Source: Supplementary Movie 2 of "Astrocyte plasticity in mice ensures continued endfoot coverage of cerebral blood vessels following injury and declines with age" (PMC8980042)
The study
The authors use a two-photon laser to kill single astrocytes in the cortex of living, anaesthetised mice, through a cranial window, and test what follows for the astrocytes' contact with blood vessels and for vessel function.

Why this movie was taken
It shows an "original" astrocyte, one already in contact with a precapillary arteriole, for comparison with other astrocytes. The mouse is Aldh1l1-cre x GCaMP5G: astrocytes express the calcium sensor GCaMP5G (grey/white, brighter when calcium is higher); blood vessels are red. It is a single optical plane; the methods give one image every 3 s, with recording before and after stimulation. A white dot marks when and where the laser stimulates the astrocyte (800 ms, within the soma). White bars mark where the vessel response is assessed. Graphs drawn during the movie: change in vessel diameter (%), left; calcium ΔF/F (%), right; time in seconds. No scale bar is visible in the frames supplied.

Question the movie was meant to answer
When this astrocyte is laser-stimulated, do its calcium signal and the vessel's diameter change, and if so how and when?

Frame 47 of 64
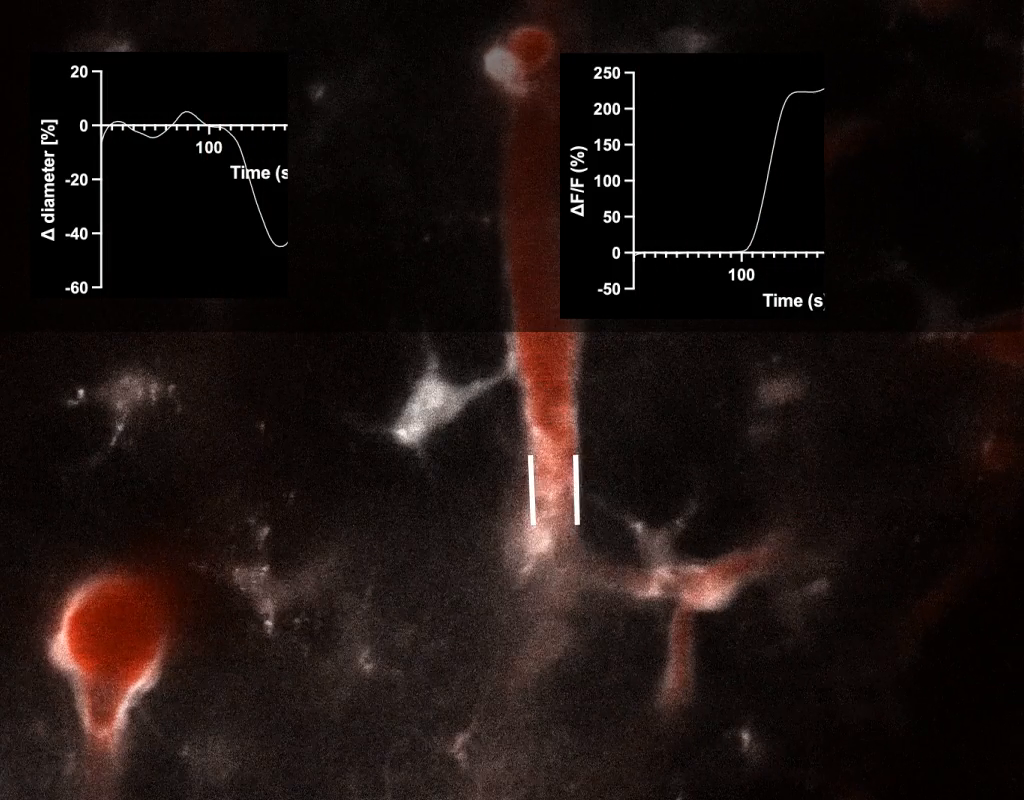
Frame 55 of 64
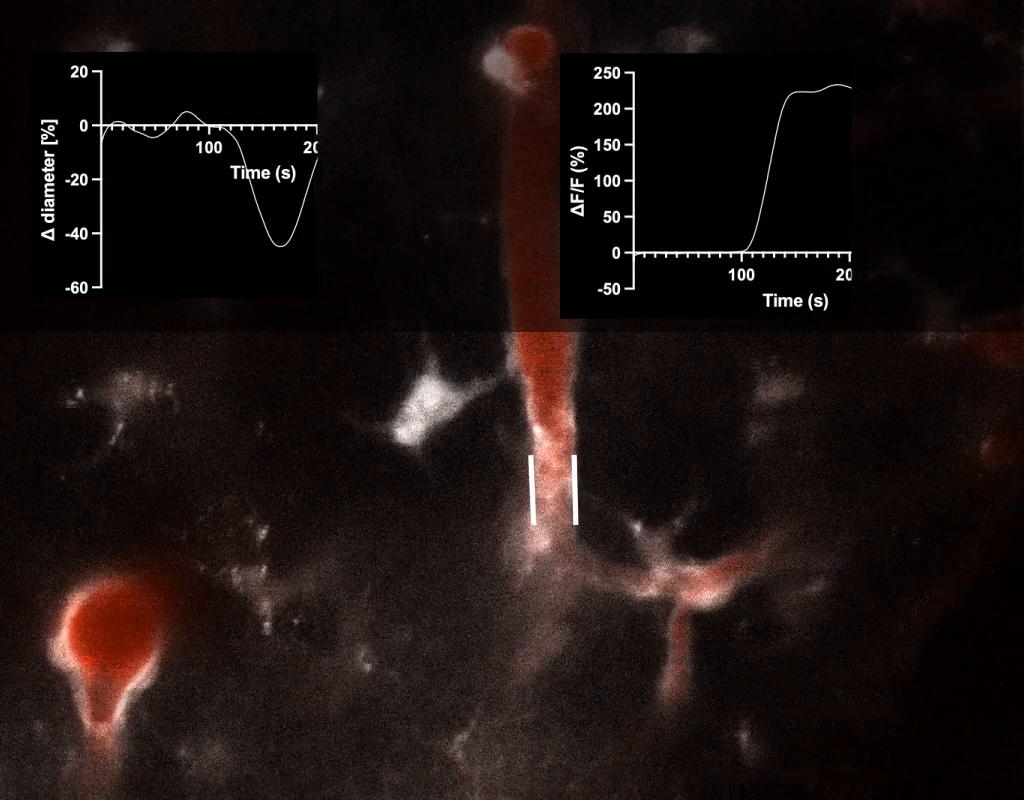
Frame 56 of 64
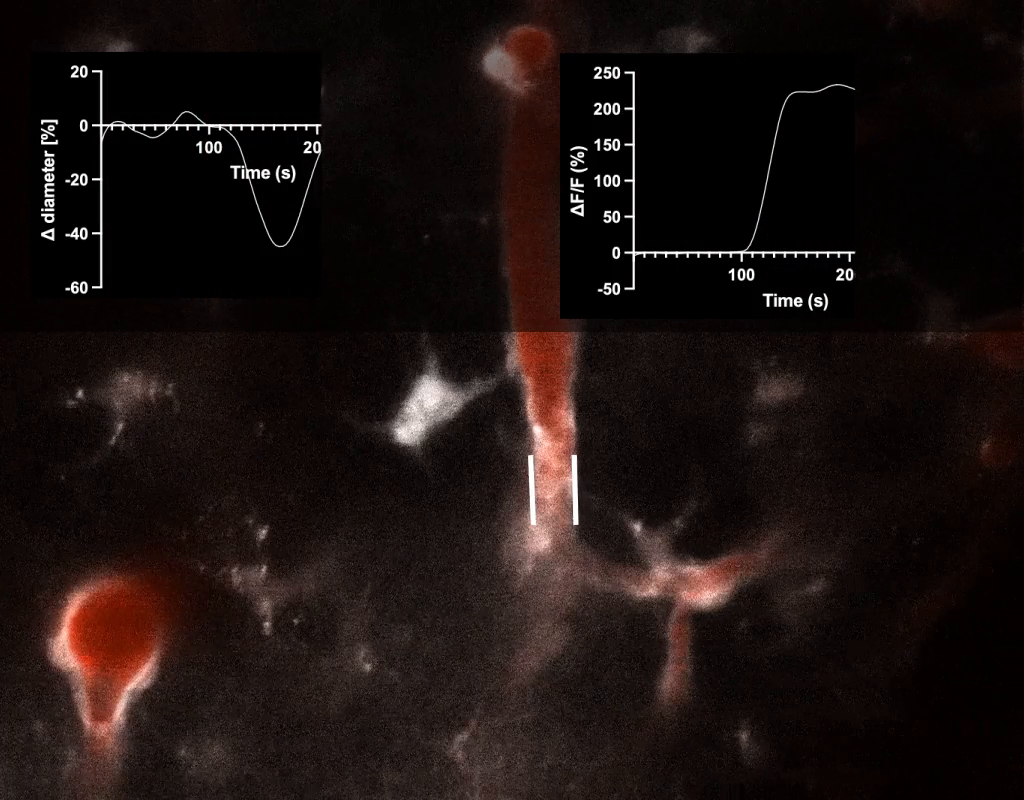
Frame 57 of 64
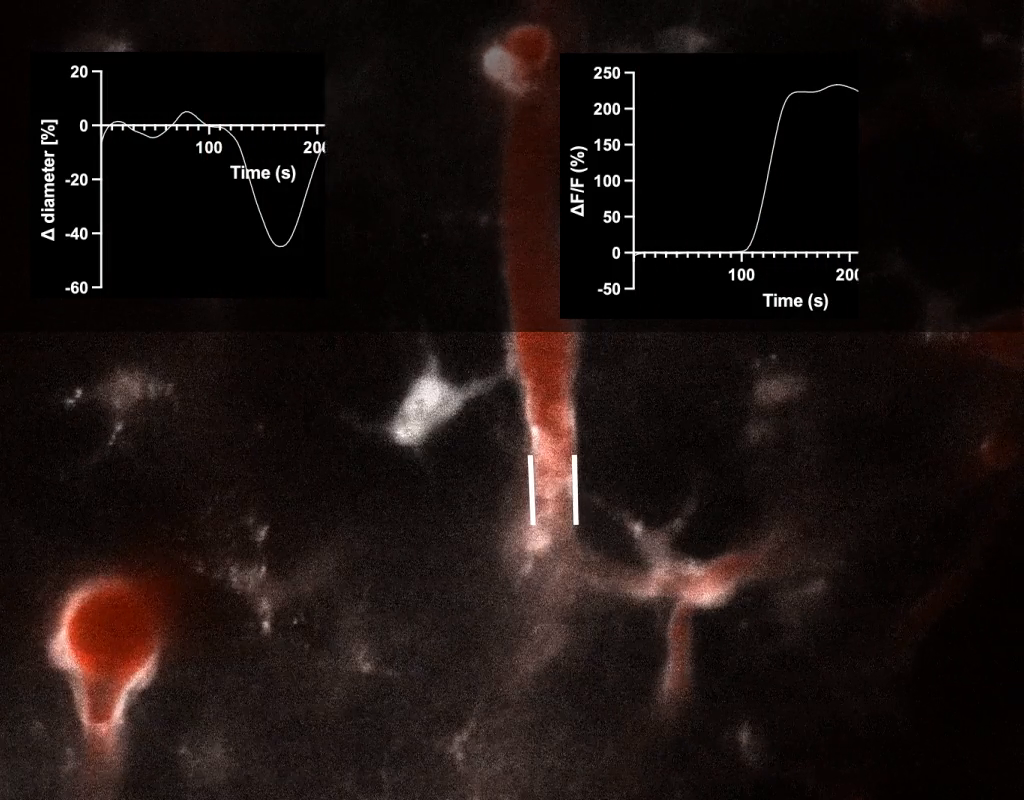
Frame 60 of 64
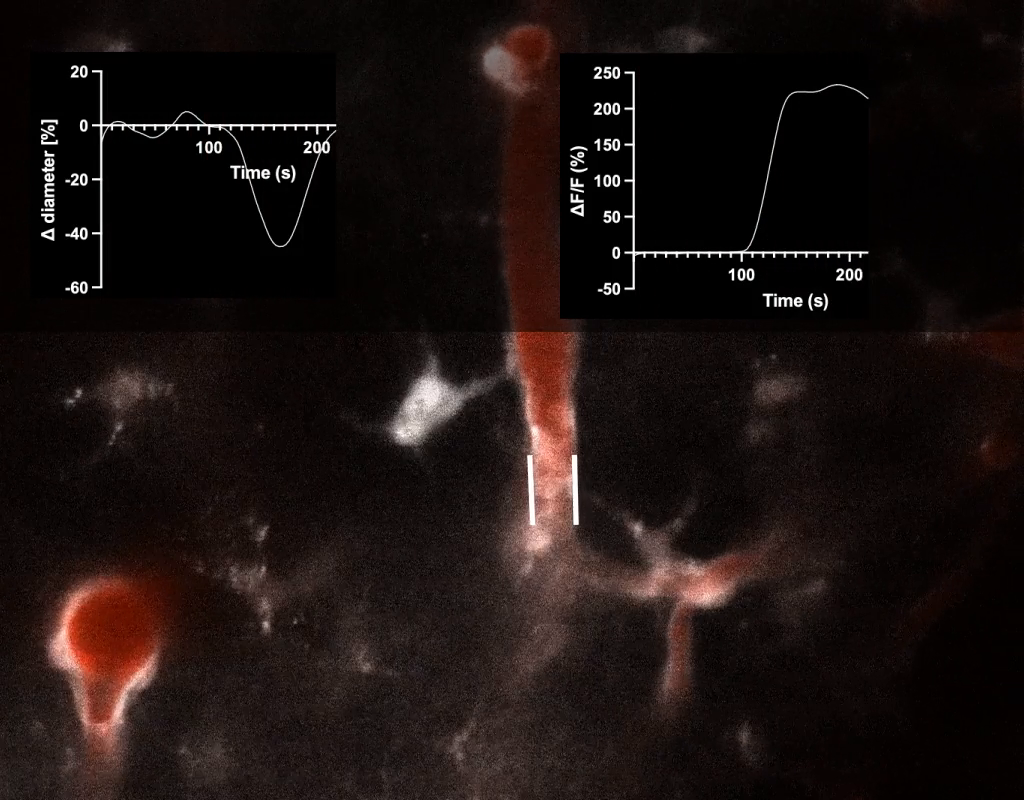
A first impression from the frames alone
The arteriole relaxes while somatic calcium stays near its peak. Seen: traced diameter turns up at about 165 s and returns to zero by about 222 s, while ΔF/F is still about 210% against a peak near 233%. The imaged lumen also begins to reopen (about 28% to 18% below baseline) while the soma stays bright. Inference: somatic calcium sets neither the duration of the constriction nor its end. Constrictor release may run down, mural cells may clear their own calcium or adapt, or a dilator signal may take over. GCaMP5G near saturation could hide an early fall in calcium, and the pictures confirm only about a third of the reopening.

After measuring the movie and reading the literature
Arteriole starts reopening while astrocyte body stays bright
In both movies of laser-hit astrocytes the narrowed vessel starts to reopen while the cell body is still bright with calcium, which the paper already plots for its whole group; in one of the two, the arm near the vessel had by then dimmed again, for reasons not tested.

A laser pulse to an astrocyte body raises its calcium, and the small arteriole it touches narrows. The first reader noticed that the arteriole starts to relax while the cell body is still bright. That holds in both movies, one astrocyte each. In Movie 2 the soma rises from 111 to 217 grey levels and is still at its maximum in the last image, almost unclipped, while the lumen goes from -26.8% to -17.5% against baseline scatter of 1.1%. In Movie 1 the lumen falls from 52 to 44 pixels and returns to 52 with the soma still far above baseline.

The full recovery drawn in Movie 2 is not in its pictures: the trace reads about zero when the imaged lumen is 17% narrow. The file holds only 15 different images, so trace and picture should not be read on one clock.

The dissociation is already in the paper. Figures 2h and 2l show mean calcium near 300% in five original astrocytes after mean diameter is back at zero, although the passages read do not discuss it. I class the finding as in the source paper.

The inference that soma calcium does not time the end of the constriction is supported for these two cells. The mechanisms offered are untested. One thing it leaves out is where in the cell calcium is high. In Movie 2 the arm near the vessel brightened from about 40 to 87, lost roughly half its rise as narrowing began and was at 42-44 from maximum narrowing on, while the soma kept rising. The first reader's refuting condition, calcium falling before the vessel relaxes, is thus met near the vessel in one cell, though not in the soma.

Much counts against building on this. It is one of two cells: in Movie 1 the processes keep about half of their rise at recovery. In Movie 2 the arm nearer the soma stays raised, the endfoot wall beside the narrowed segment stays bright, and green over the lumen increases. Distant unstimulated processes hold steady, but one thin process next to the vessel changed strongly, so a local shift of focus as the vessel shrinks is not excluded. No calcium-independent marker is available to settle it.

Injury is a further possibility: the authors told reviewers that constriction could not be repeated and that ATP from a dying cell was possible. Elsewhere, long astrocyte calcium with only transient dilation is reported (PMC9780254). 

Deciding test: soma, process and endfoot calcium with raw diameter, cell by cell, in the original 3 s recordings of all five original astrocytes, repeated with a calcium-independent dye.

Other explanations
1. Release runs down, or mural cells recover, while calcium stays high (first reader's view). For: Movie 1; in another preparation sustained soma and endfoot calcium gave only transient dilation. Against: the near-vessel process in Movie 2. Untested here. About 0.4.
2. Injury: one pulse of ATP or another agent from a damaged cell, soma calcium being a sign of damage. For: not repeatable. Against: negative controls had the largest calcium rise, and the authors report no vessel response, though Fig. 2p shows a mean maximum near -20% with one cell near -43%. Can coexist with the others; about 0.4 as the origin of the long soma signal.
3. Focus or geometry change dims the process. For: 11 px drift; endfoot wall upstream falls below its baseline and was dimming before the laser; large vessel signal drops from 90 to 72; green over the lumen rises; a thin unstimulated process beside the vessel changes from 27 to 56 and broadens. Against: two unstimulated processes farther off hold steady from frame 40 on (56-68 and 23-28), local sharpness stays at 0.12-0.14, and the dimmed process keeps nearly its width. About 0.4.
4. Sensor saturation hides a soma fall. Soma rose until frame 53 and pixels are hardly clipped, but a high-affinity sensor cannot exclude it. About 0.15.
5. Reopening is only trace smoothing. Rejected for direction (lumen reopens in pixels); upheld for size and timing.

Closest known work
Nearest: PMC8980042 (source, opened), same experiment, already plots the dissociation as group means for five original astrocytes. Left as new: only a soma-versus-process comparison in one cell.
PMC9780254 (opened, passages): chemogenetic agonist gives 20-40 min soma and endfoot calcium elevation with only transient arteriole dilation. Same: vessel response ends while calcium is high. Differs: dilation, awake, many cells.
PMC7566700 (opened, passages): after seizure endfoot calcium peaks at the start of constriction and returns to baseline while constriction lasts over an hour. Same: durations do not match. Differs: opposite order, seizure.
PMC4023041 (review, opened, passages): uncaging in astrocyte somata evokes constriction (Mulligan and MacVicar 2004, cited there, not opened).
PMC3410924 (opened, passages): says uncaging-evoked endfoot peaks precede soma peaks; slices.
PMC10487464 (opened, passages): optogenetic astrocyte calcium without significant diameter change.
PMC7758506 (opened, passages): soma, arbor and endfoot analysed separately in sensory responses.
PMC2840528 (Girouard 2010) could not be opened.

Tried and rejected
Frame repetition: 15 distinct images, so fine timing is not available. Drift of 11 px corrected before measuring. Soma clipping negligible, under 1 in 10,000 pixels after stimulation. Fixed-box soma readings at frames 27-35 contain the white dot and are not used. Red-only half-height width includes the white bars; red minus green used. Endfoot wall brightness is not used for a calcium fall: upstream it dims before the laser, and next to the narrowed segment it stays bright. The thin unstimulated process beside the vessel overlaps the moving wall, so it is a poor control, but its change from 27 to 56 is counted under the focus rival. Stimulated cell's upper process: too weak to read. Capillary width fit and third Movie 1 width position: unstable.

